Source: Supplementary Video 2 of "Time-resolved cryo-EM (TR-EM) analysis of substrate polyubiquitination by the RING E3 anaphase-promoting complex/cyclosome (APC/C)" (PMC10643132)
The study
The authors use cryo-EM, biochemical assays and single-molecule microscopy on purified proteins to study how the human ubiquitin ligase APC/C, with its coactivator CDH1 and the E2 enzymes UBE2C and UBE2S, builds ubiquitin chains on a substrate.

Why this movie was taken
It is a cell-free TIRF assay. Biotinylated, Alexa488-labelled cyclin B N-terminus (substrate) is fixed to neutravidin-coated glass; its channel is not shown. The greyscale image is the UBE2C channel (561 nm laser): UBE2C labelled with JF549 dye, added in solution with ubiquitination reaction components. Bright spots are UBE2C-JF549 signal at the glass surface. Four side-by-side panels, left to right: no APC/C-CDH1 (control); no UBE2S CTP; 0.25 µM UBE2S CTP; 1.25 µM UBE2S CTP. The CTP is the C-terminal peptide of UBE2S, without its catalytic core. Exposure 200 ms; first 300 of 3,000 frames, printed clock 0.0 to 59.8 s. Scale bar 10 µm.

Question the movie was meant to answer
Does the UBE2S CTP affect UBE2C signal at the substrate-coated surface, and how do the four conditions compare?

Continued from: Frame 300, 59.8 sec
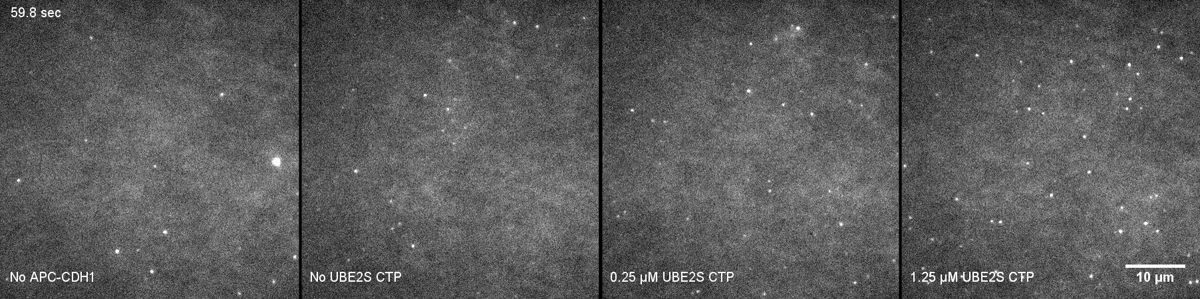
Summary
APC/C-CDH1 bound to surface-tethered cyclin B provides docking sites for UBE2C. From other work, UBE2C binds the APC2-APC11 module and the UBE2S tail binds separately, between APC2 and APC4 (PMC5717348). Without CTP, UBE2C cycles fast: of about 28 spots at 0.0 s only 4 are still held at 2.0 s, and most stays last one to three 200 ms exposures. Numbers fluctuate, for example rising to 36 at 18.4 s and falling to about 19 by 19.0 s, much as chance arrivals should. At 0.25 µM CTP, brief visitors coexist with 10 to 17 sites held across each later interval. At 1.25 µM, about 22 to 33 sites are held across the later intervals while others exchange. Without APC/C-CDH1, UBE2C shows few brief visits but about a dozen mostly long-lived stuck spots, plus bright probable aggregates. All but one of the control's clear starting spots are gone by about 18 s, through bleaching or release; one lasts to about 35 s. Focus drift affects some frames, notably the control near 11 s and 0.25 µM near 15 and 42 s.

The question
Yes, with limits. Mean UBE2C spots per exposure are about 12 in the control, 22 without CTP, 25 at 0.25 µM and 41 at 1.25 µM, and 1.25 µM is highest in 97% of exposures. The gain does not come from more frequent arrival: new visits away from long-held sites number about 57 per second without CTP but 28 and 27 at the two doses. Stays lengthen instead: 12%, 18% and 20% of those visits reach 0.6 s, and 2%, 5% and 8% reach 1.2 s, so 0.25 µM has a small effect on stay length though little on number. The caveat is that most of the excess at 1.25 µM comes from sites held over 10 s, about 27 spots at any moment, against 14 at 0.25 µM, 9 in the control and 3 without CTP. The control shows that sticking can produce such sites and varies between surfaces. One field per condition, with unknown APC/C density, cannot separate slower UBE2C release, very fast reloading, longer APC/C retention on substrate and extra sticking.

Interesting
First, some sites stay filled for the whole minute: one without CTP, two at 0.25 µM and seven at 1.25 µM, but no clear control spot. UBE2C may be repeatedly reloading retained APC/C, escaping bleaching; stuck multi-dye particles are the alternative, since faint control spots also flicker in place throughout. Confidence is low to moderate. Mixing two UBE2C dyes, or washing out free UBE2C, would test it.

Second, without CTP, brief visits return to the same place 2 to 10 s later about 2.5 times as often as chance predicts, falling to 1.4 times after 30 s. APC/C may outlast individual UBE2C visits, allowing several ubiquitin transfers per substrate engagement. Confidence is moderate; blinking or clustered substrate could contribute. Co-imaging labelled APC/C and substrate would test it, and would also show whether CTP prolongs APC/C retention.

Third, stays do not follow one release rate: without CTP, the chance of leaving per exposure falls from about 65% at first to about 43% by the fifth. This may reflect charged versus uncharged UBE2C, or bare versus ubiquitinated substrate. Confidence is low, since sticking and rapid rebinding could suffice. Dwell times could be compared without E1 or ATP, or with lysine-free substrate, after control subtraction.

